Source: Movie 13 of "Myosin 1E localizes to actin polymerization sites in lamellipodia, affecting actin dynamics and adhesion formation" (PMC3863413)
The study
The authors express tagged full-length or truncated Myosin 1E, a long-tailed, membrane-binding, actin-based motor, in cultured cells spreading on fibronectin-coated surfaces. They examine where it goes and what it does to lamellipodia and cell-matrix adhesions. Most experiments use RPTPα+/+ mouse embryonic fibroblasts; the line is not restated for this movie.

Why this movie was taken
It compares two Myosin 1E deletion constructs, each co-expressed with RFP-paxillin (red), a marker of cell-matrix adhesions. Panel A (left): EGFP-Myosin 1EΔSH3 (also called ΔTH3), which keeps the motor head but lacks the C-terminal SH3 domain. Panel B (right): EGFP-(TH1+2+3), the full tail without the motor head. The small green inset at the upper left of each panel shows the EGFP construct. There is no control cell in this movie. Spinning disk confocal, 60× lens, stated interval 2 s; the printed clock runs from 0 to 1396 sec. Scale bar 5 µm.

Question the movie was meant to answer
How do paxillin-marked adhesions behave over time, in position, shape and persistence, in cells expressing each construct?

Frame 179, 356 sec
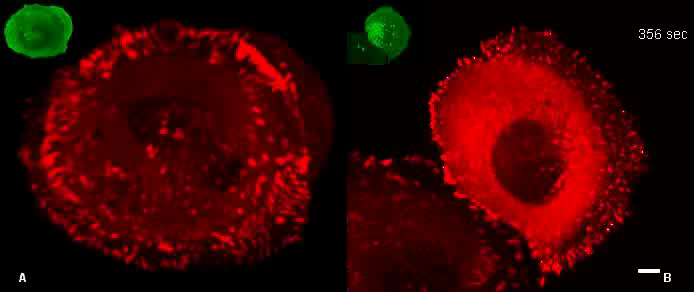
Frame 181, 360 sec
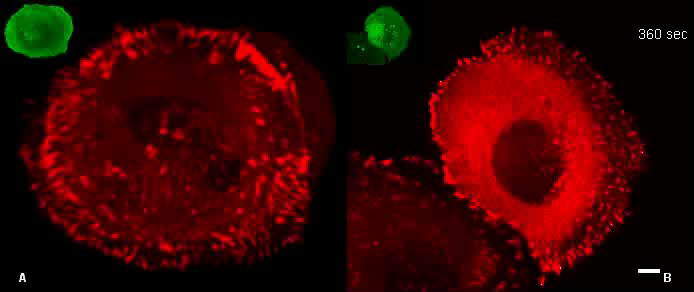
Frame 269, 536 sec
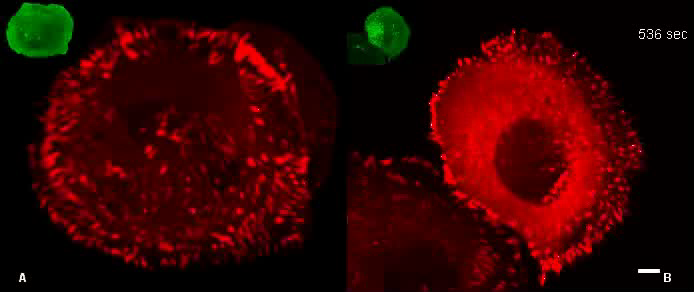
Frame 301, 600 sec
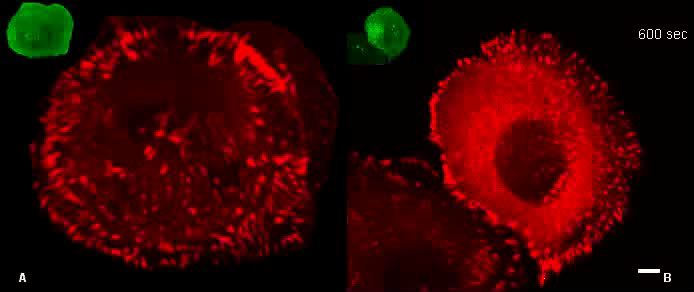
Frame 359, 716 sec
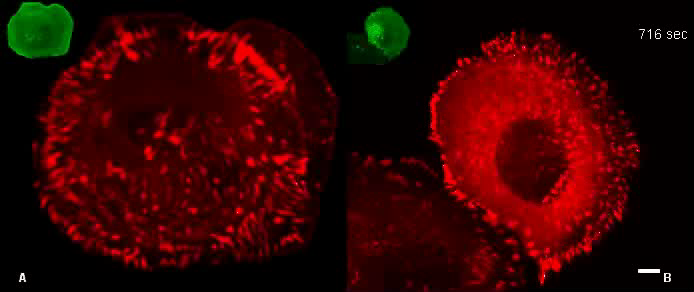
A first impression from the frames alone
The nucleus drifts over a substrate-fixed paxillin row, and its margin looks flattened where it meets the row. Seen: the contact-side nuclear margin moves steadily away from the neighbour over the movie, by roughly 3 µm judged against the scale bar. The paxillin row, distinct by about frame 200, stays in nearly the same place. The nearby nuclear outline changes from a smooth oval to a straight facet ending in a corner. The notes record the row and the drift separately but not their relative motion or the facet. Established: nuclei can be moved and deformed by actin cables and adhesion-anchored stress fibres. Inference: the row may anchor a ventral actin bundle that the nucleus slides over or is pressed against. Alternatively, bright adhesions may simply overlie and hide a round edge. Either way, a row that stays put while the nucleus moves is more likely bound to the substrate than to the nuclear envelope.

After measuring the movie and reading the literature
Nucleus slides over a nearly fixed adhesion row
In one fibroblast (1 of 1 measurable) the nucleus drifted about 3 micrometres past a nearly stationary row of cell-to-surface adhesions, and its apparently flattened edge is probably a still-rounded edge partly covered by those bright adhesions.

First, what cannot be settled: there is one cell, no nuclear dye, no z-stack, no actin and no control. Whether the row lies under the nucleus, what moves the nucleus, and any link to the Myosin 1E tail are untested.

The first reader saw two things in the tail-expressing cell: the nucleus moves relative to a stationary paxillin row, and its margin becomes flat there. The motion is real. The flattening is more probably an overlay along most of the row.

The nucleus is a dark hole in cytoplasmic paxillin. Its outline, fitted to the clean contact-side arc, shifts about 14.5 px (3.3 µm) between frames 86 and 692 with little size change. The row shifts about 0.75 µm, similar in size to edge adhesions, whose directions differ. Relative motion is about 2.6 µm, mostly parallel to the row, so the row is not carried by the nucleus.

A kymograph shows a dark band opening on the row's outer side. In the central strip a second, outer border is found in 29 of 30 time windows from frame 228 onward, moving from 6.5 to 11.5 px while the facet line stays within 1.5 px of its place. The early rounded outline, shifted without using the row sector, lands nearer that outer border than the facet in 29 of 30 windows, with mean errors of 1.4 and 8.5 px. On a visible held-out sector the same method errs by at most 1.3 px. A synthetic true facet with bright dashes, noise and JPEG compression gave no outer border, while simulated edges at 8-12 px were recovered.

Some measurements go the other way. At the upper end of the row the outer border appears in only 12 of 30 windows. The dark band is shallower (minimum 0.30) than the simulated nucleus (0.06 or less), and shift-only predictions run about 1.5 px short late in the movie. Local flattening at the upper end, or a shallow dent in the basal surface, is not excluded.

No other movie opened can test this, and panel A's nuclear shadow fades. The source text passages, Figs 4-7 and Figs S1-S6 deal with lamellipodia and adhesions, not the nucleus. The nearest paper opened, PMC7877910, describes adhesion-anchored thin stress fibres forming beneath moving nuclei. What remains is one ordinary example, and a caution about reading nuclear outlines through bright adhesions.

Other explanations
1. True flattening by a ventral actin bundle (about 0.12, including partial or local flattening). For: straight inner border; no outer edge in 18 of 30 upper-strip windows. Against: outer edge in 29 of 30 central windows where a rounded outline predicts it; a synthetic true facet shows no such edge. Actin not imaged; a shallow basal dent is invisible here.

2. Band of thin or paxillin-poor cytoplasm, or compression halo (about 0.08). For: band is shallower than a simulated nucleus; heavy compression. Against: it widens with the nuclear advance, is darker than gaps elsewhere, and blur plus JPEG did not make it. The movie codec itself was not simulated.

3. Stage drift or focus change as the source of the full 3.3 µm (about 0.02). Against: reference adhesions move no more than about 1 µm; fitted size is stable.

4. Row bound to the nuclear envelope (under 0.03). Against: about 2.6 µm relative motion.

Cause of the drift (polarisation, contact, tail construct): untested, one cell and no control.

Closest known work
Nearest, opened at passages: PMC7877910. In migrating U2OS cells about 80% of cortical stress fibres, with adhesions at both ends, form underneath the nucleus, which translocates as the cell moves. Same: adhesions beneath a moving nucleus. Different: TIRF with nuclear, paxillin and myosin labels; the passages read do not describe an apparent facet. Left as new: only the measured slide past one adhesion row, mostly parallel to it, in one spreading fibroblast.

PMC7463699 (opened at passages): nucleus repositions to the rear as spreading fibroblasts polarise; the passages read do not track an adhesion row against it.

Abstract openings only, not opened: PMC4377574, invadopodia anchored at matrix adhesions indent the nucleus, a true deformation; PMC8730821, nucleus shaped by moving cell boundaries; PMC4761371, contact inhibition of locomotion.

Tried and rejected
Half-level radial contour: snaps to the row, so cannot test the facet. Bright-spot removal by opening: unstable in the row sector; curvature values not used. Free scale-and-rotation fit: held-out error up to 4.4 px, so the shift-only fit is preferred. My first report quoted 4 of 10 predictions; the full set of 30 windows now replaces them. Panel A as a second cell: nuclear shadow fades.

